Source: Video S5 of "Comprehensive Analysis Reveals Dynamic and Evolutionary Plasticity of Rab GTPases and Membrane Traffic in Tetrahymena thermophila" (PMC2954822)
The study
The authors survey the Rab family in the single-celled ciliate Tetrahymena thermophila. Rabs are small GTPases that regulate membrane traffic between compartments. They tag each Rab with GFP and film it in living cells.

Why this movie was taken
It is the live recording of one family member, TtRabD3, fused to monomeric GFP and expressed from a cadmium-inducible promoter. By the general protocol, growing cells are induced for about 2 h in S medium, then immobilised in a polymer solution and imaged by confocal microscopy at room temperature. One cell fills a single panel. Green is the GFP fusion; no second marker is shown. Tetrahymena cells are about 50 by 20 µm, with an oral apparatus near the anterior, where food is taken up, and a cytoproct near the posterior, where undigested material is expelled; neither is labelled in the frames. Frames were collected at 2 per second and play at 4× speed; 150 frames would cover about 75 s. No scale bar or clock. Whether each frame is one plane or a projection is not stated.

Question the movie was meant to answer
Where in the living cell is this Rab found, and does the labelled material move or change over time?

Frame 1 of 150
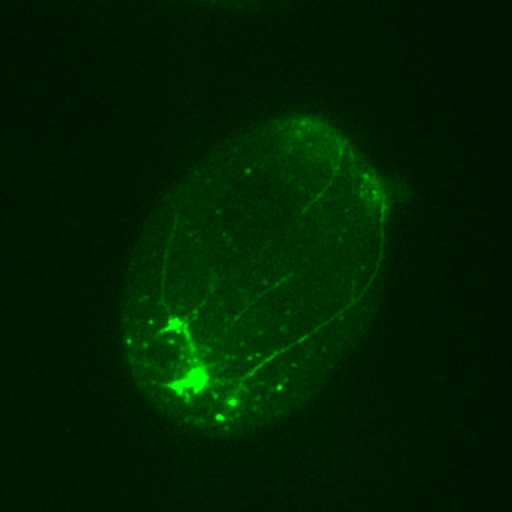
Rab GTPases cycle between a GTP-bound form that sits on a membrane and recruits motors, tethers and other effectors, and a GDP-bound form that is extracted back into the cytosol. GFP-TtRabD3 should therefore mark whichever compartment this Rab serves, and filming at two frames per second tests whether that compartment moves, branches or exchanges material. Tetrahymena carries heavy membrane traffic: food vacuoles form at the oral apparatus, mature as they circulate, and empty at the cytoproct, while membrane is recycled.

In this cell TtRabD3 is concentrated on a few structures over a weak cytosolic haze. Two intense, jagged masses lie near one end, joined by a thick strand, with scattered puncta around them. Long, thin, sometimes forked filaments run from this region along the cell's length, one following the periphery to a punctate patch near the other end. That patch, beside a slight bulge, is probably the oral region, which would make the masses posterior, perhaps near the cytoproct; no marker confirms this.

The filaments could be membrane tubules drawn out along microtubules, or rows of vesicles too close to resolve. The masses may be clustered membrane, though induced overexpression could enlarge them. One frame cannot show whether any of this moves.

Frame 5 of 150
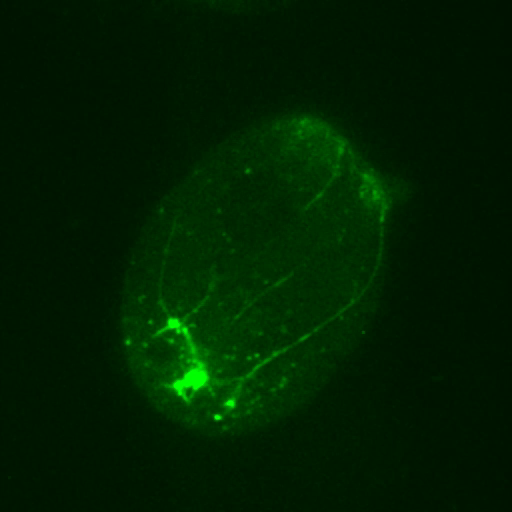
The TtRabD3 compartment is remodelling within about two seconds, but mainly at its edges. The smaller mass becomes more compact while the spike on its outer side lengthens, and the larger mass loses much of its pointed outer projection as short prongs sharpen along its lower margin. Changes this fast suggest labelled membrane being pulled into tubules and drawn back, probably by motors on microtubules. A static protein aggregate would not be expected to do this, which weakens the overexpression-clump reading without excluding it.

The long filaments keep their paths, so they probably follow stable cytoskeletal tracks. The peripheral one now shows a clearer fork at its posterior end, one branch toward the larger mass and the other to a bright punctum, suggesting a linked network, although overlap could mimic a connection. Nearby, another bright punctum elongates and gives way to several dimmer ones. It may have broken up, or partly left the focal plane.

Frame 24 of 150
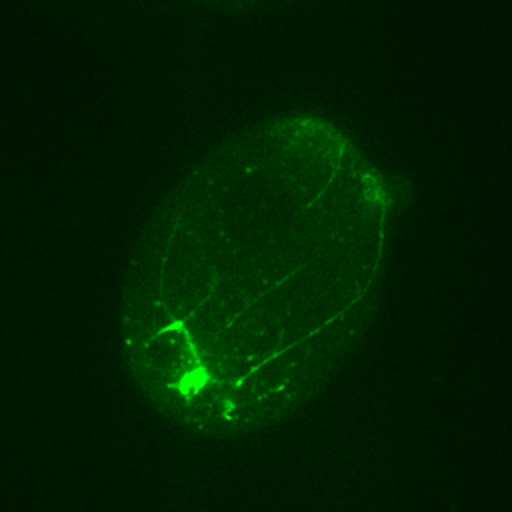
TtRabD3-labelled membrane keeps changing shape over these roughly nine seconds, and compact bodies now turn into tubules. The smaller mass stays rounded at first, then flattens and tapers into its outer spike, which becomes a thick, curved arm, as if stored membrane were being drawn out by motors. The larger mass does the reverse, pulling in most of its lower prongs and leaving a short outer peg, while the strand between the masses persists.

The peripheral filament loses its branch to the bright punctum about midway and now ends in a bright tip at the old fork, so that link was transient. The punctum stays round for several more seconds, then within about 1.5 s it is replaced by a zigzag tubule. It may have unfolded or fused with the neighbouring punctum, which had been stretching repeatedly; rotation of a curved tubule into view is also possible.

The long filaments still hold their courses, consistent with stable tracks, although the central one becomes visible over a longer stretch.

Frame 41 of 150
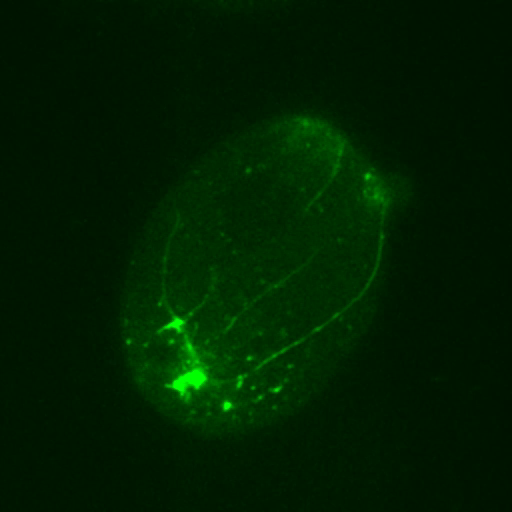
TtRabD3-labelled membrane now runs the earlier conversion in reverse: the zigzag tubule near the posterior end gathers into a short two-lobed rod, then a single bright round punctum. This takes about 7 s, much slower than the 1-1.5 s change that produced it. A tubule that had simply lost its hold would be expected to spring back quickly, so a stepwise release of several attachments, or membrane being pulled actively in both directions, is a better guess. Rotation toward an end-on view still cannot be excluded.

The smaller mass retracts most of its curved arm and becomes a star-shaped hub, with the long filaments meeting at its points. The larger mass spreads outward and regrows lower prongs, while the strand between them becomes broader and more diffuse, perhaps as membrane disperses or drops out of focus.

The peripheral filament forks briefly at its posterior tip, then the bright end sits apart as a short rod, with a faint thread running from the larger mass toward this site. The tip may have pinched off, or the linking tubule may have become too thin to see. The filament's long course is unchanged.

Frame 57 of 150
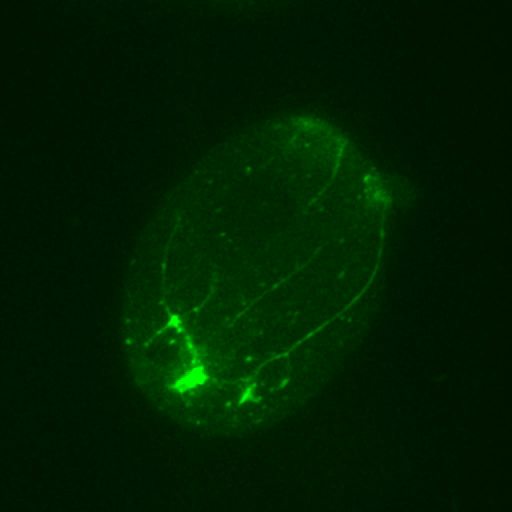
TtRabD3-labelled membrane now reorganises into a branched junction near the posterior end. The round punctum holds its shape for 1-2 s, then within about 1 s stretches into a tubule reaching toward the peripheral filament. It contracts at the filament's tip, then sprouts arms to become a small star-shaped hub. Because its material shifts toward the filament, simple rotation becomes a less likely explanation; motor pulling, perhaps followed by tethering or fusion, fits better.

The peripheral filament meanwhile gains a thin side branch toward a neighbouring rod, faint at first, then bends where the branch joins. The filament's posterior part is therefore less fixed than earlier notes implied. A bend at a three-way junction suggests a continuous tubule under tension, though overlap remains possible.

The smaller mass briefly thickens toward the filament above it, then rounds up and sends out a thin outer arm. The arm ends on a punctum that has sat in the same place since the first frame, one of three immobile puncta around a dimmer round area, perhaps vesicles docked on an unlabelled vacuole. The arm may be contacting this punctum or only passing over it. The larger mass loses its lower prongs, and the strand between them becomes narrower and beaded.

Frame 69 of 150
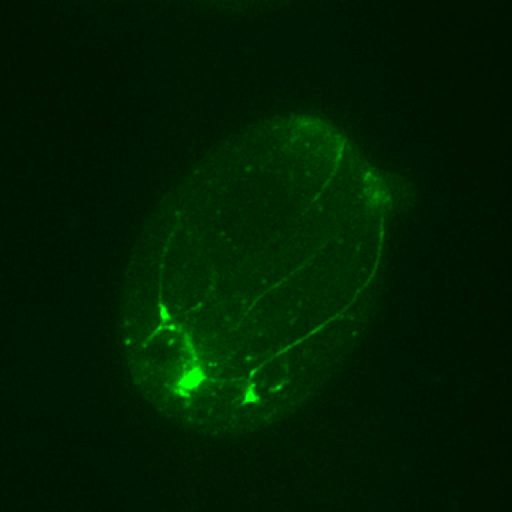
TtRabD3-labelled membrane at the three-way junction now relaxes before it lets go. Within about 1 s the peripheral filament straightens completely, yet the side branch still joins it and slackens into an arc toward the rod. The branch breaks up and dims only over the next several seconds, and by the end it is a faint trace. The pull therefore seems to have eased along the branch, perhaps where it is held near the rod, and the filament did not spring back because the branch snapped. Bending and straightening at the junction favour a real connection, though overlap is not excluded.

The filament's posterior hub retracts several arms into a compact body, then tapers toward the filament's kinked tip over the last few seconds, perhaps as membrane is drawn back into the tubule.

The smaller mass shifts forward and becomes teardrop-shaped along its long filament, leaving the outer arm meeting the strand at a fork behind it. Motors may be drawing its membrane along this track. The strand between the masses first looks smoother, then becomes diffuse, so it may be thinning or leaving focus. The larger mass becomes more compact and nearly sheds a lower lobe, while its thread toward the peripheral filament grows clearer.

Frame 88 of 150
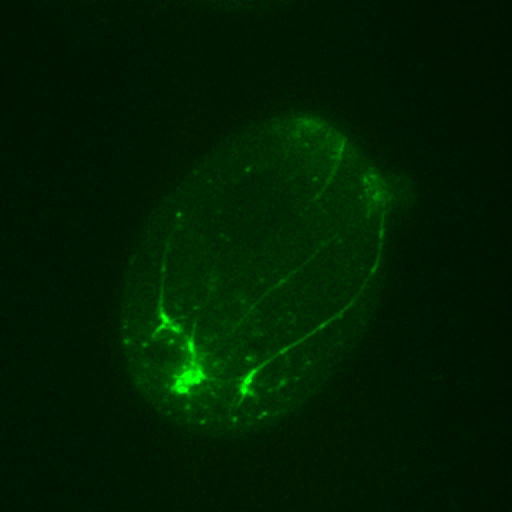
TtRabD3-labelled membrane is being redistributed from compact bodies into tubules. The hub at the peripheral filament's posterior end keeps its triangular shape for about 3-4 s and sends a thin tail toward the cell margin. Over the next few seconds a second, parallel tail appears and the hub's neck to the filament thickens. By the end, hub and filament form one tapered process and the kink is gone. This supports the earlier suggestion that the hub was being drawn into the filament, probably by motors, with fusion or a widening of an existing tubular neck. Paired tails suggest two neighbouring tracks pulled at once.

The smaller mass similarly thins into a branched junction as its long filament brightens just ahead of it. Its outer arm draws back from the immobile punctum it had reached, which stays where it was, so the punctum was not shed by the arm. The strand sharpens and sends a new spike forward, while the larger mass becomes looser and more granular.

The thread from the larger mass to the peripheral filament fades almost completely, so it has either thinned below visibility or let go. The nearby rod gives way to dim puncta, and more puncta appear along the posterior margin; fragmentation or a focus shift could explain either.

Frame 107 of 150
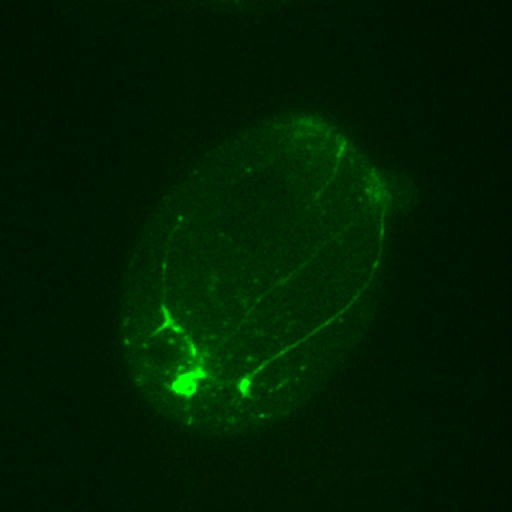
TtRabD3-labelled membrane now gathers back into compact bodies, reversing the previous interval's trend. At the peripheral filament's posterior end, the two parallel tails first lengthen, one reaching almost to the cell margin over about 2 s. Over the next 4-5 s they shorten and dim and the thick neck thins, leaving a dense knob on a narrow, smooth filament by about 7 s, with faint tails still trailing for a few seconds more. Membrane probably shuttles between knob, tails and filament as pulling and membrane tension alternate.

The filament's side branch comes back at the old junction within the first second, as a short stub. About 7 s later it again runs in an arc to the nearby rod, which has also returned, and then it fades once more. Reuse of the same site favours a lasting tubule or track that goes in and out of view.

The larger mass condenses from a loose cluster into a bright, smoother body as a curved arm closes round a small dark centre, perhaps clustered tubules coalescing or wrapping around a lumen. The strand loses its forward spike within about 6 s and curves toward the smaller mass, now a clean, straight-armed Y. Its long filament keeps its bead and the bright punctum at its anterior end. The main filament courses barely change, still consistent with stable tracks.

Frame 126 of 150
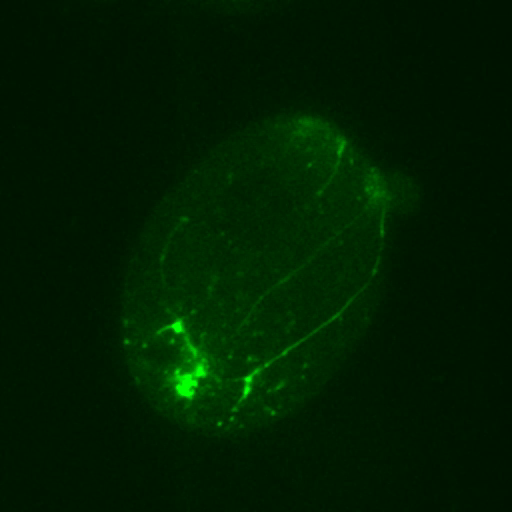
TtRabD3-labelled membrane is again being drawn out of the peripheral filament's posterior knob. Within about 1.5 s the knob grows a thin tail toward the cell margin. Over the next 3-5 s the body stretches and its neck nearly disappears, then a thick tapered process rejoins the filament. By the end this is a bright node with a beaded tail, and puncta lie in line beyond it, perhaps vesicles shed from the tip or beads on a tubule too thin to see. The filament's mid-course also kinks for several seconds and then relaxes, as if briefly pulled sideways.

The thread from the larger mass's side strengthens and meets this node. Its return along a similar path suggests it had thinned or left focus, though a new tubule could follow the same track.

The smaller mass pulls in its forward arm and becomes a compact body as the adjoining filament fades, while the strand behind it straightens. The larger mass loses its dark centre and becomes lobed, so any lumen was short-lived or moved out of focus.

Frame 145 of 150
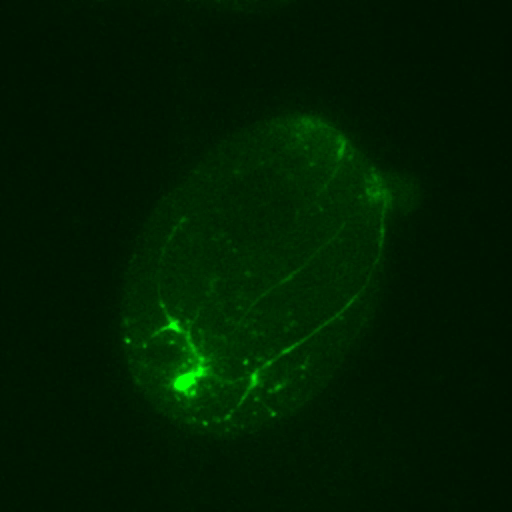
TtRabD3-labelled membrane is again being spread from compact bodies into tubules, except in the larger mass, which condenses. At the peripheral filament's posterior node, the beaded tail fills into a thick, smooth process within about 1.5 s. It then shortens and thickens, and finally thins into a long tail ending at a punctum near the margin, while the node shrinks. Some of the beads I suggested might be shed vesicles were therefore probably on a continuous tubule.

The peripheral filament itself carries membrane forward. Two bright beads on it slide toward the presumed anterior by about 5% and 8% of the cell's length in some 10 s, while a third, close to the anterior patch, stays put. Cargo on a microtubule or a bulge moving along one tubule would both look like this.

Within about 4.5 s the smaller mass regains its link to the long filament, then draws out a forward arm and becomes star-shaped. The strand behind it grows a thin forward spike. The larger mass loses most of its lobes and becomes a smooth, elongated body, keeping a small lobe on its lower edge that briefly looks ring-like.

The thread from the larger mass to the node varies in strength but keeps its path, which favours a lasting tubule. The long filaments hold their courses, consistent with pliable membrane moving along stable tracks.

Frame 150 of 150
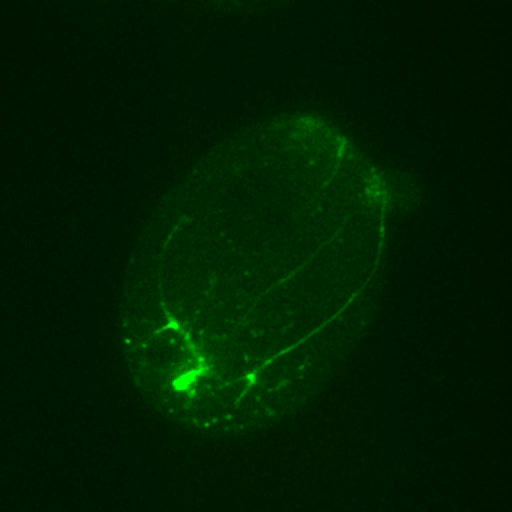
TtRabD3-labelled membrane is drawn back into the peripheral filament's posterior node in the movie's last 2.5 s. The node's long tail still reaches toward the margin for about 1 s, then loses contact with the punctum at its tip and shortens into a stiff spike. The node becomes more compact, while a punctum stays near the margin. The tubule may have lost its hold there and recoiled, or shed its tip as a vesicle; a distal part too thin to see is also possible.

The sagging thread from the larger mass straightens near the node but fades closer to the mass, as if pulled taut and thinned. The smaller mass becomes teardrop-shaped, with a smoother neck into its long filament, while the larger mass changes little.

Across the movie, TtRabD3 marks a mainly posterior, tubular-vesicular compartment whose hubs and tubules repeatedly interconvert within seconds. Its long filaments largely keep their courses, and on the peripheral one bright beads slide, over the second half mostly toward the presumed anterior. Pulling by motors along microtubules is the likely mechanism, but neither motors nor microtubules are labelled, and the compartment's identity remains open.

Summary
Rabs in general recruit motors and tethers to the membranes they occupy. Here TtRabD3 marks a tubular-vesicular compartment: hubs near the presumed posterior end, long filaments along the cell and scattered puncta, over a weak cytosolic haze. The hubs act like membrane reservoirs that are repeatedly drawn into tubules and gathered back. By about 12 s the smaller mass had become a curved arm and a nearby punctum a zigzag tubule. By 20 s the tubule was a round punctum again. By 28 s it had reached the peripheral filament and formed a star-shaped hub, while the filament bent at a new side branch. The filament straightened by about 29 s with the branch still attached; the branch then faded and reappeared at the same site near 44 and 51 s. The hub merged into a tapered process by about 44 s, was a knob again by 51-53 s, and extended and retracted until the end (74.5 s). The larger mass loosened and condensed. The long filaments mostly kept their courses, but a bright bead slid along the peripheral one, covering nearly a fifth of the cell's length over the last 50 s. Motors pulling membrane along microtubules, opposed by membrane tension, probably explain this. Growing microtubule tips are an alternative, since they can draw out membrane without motors in a reconstituted system (PMC7090928). Nothing in the movie labels either.

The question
TtRabD3 is found on bright, mainly posterior hubs, long filaments running toward the presumed anterior, a punctate patch there and scattered puncta (frame 1). The polarity is inferred: the end with the hubs is slightly broader, as the cytoproct end is in two companion recordings of other Rabs. The material clearly changes: a round punctum in frame 41 gives way to a triangular hub at the peripheral filament in frame 69, a beaded process in frame 126 and a compact node with a spike in frame 150. It also moves: beads on the peripheral filament slide, at first back and forth and later mostly toward the presumed anterior, while others stay put, as do three puncta beside the smaller mass.

The movie answers location and dynamics clearly for this cell, but the compartment's identity not at all. With no second marker, unknown focal depth and induced expression, net transport, fusion and fission remain unproven.

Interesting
1. The filament's side branch bent it, then the filament straightened while the branch was still attached (frames 57–60), suggesting a connected tubule whose pull eased before the link faded. Confidence is moderate, because overlap is possible. Photobleaching one arm would test whether GFP-TtRabD3 refills from its neighbour; cutting the branch with a laser while the filament is bent would test for tension.

2. Long filaments keep their paths while the hubs remodel, and the central and peripheral ones can be followed toward the presumed oral patch (frames 126 and 150). The sliding beads suggest that they carry membrane between the oral region and the posterior. Confidence is high for stable paths, moderate for bead movement, low for function. Microtubule labelling, nocodazole, and markers for the oral apparatus and cytoproct would test this.

3. A dim bulge beside the anterior patch grows by roughly a fifth in area between frames 1 and 150, keeping about the brightness of the cytosol. A cytoplasm-filled bleb caused by immobilisation is the likelier reading and would raise concern about cell stress; an oral structure moving into focus is less likely. Confidence is moderate for growth, low for its nature. Transmitted light, a membrane dye and gentler mounting would distinguish these.

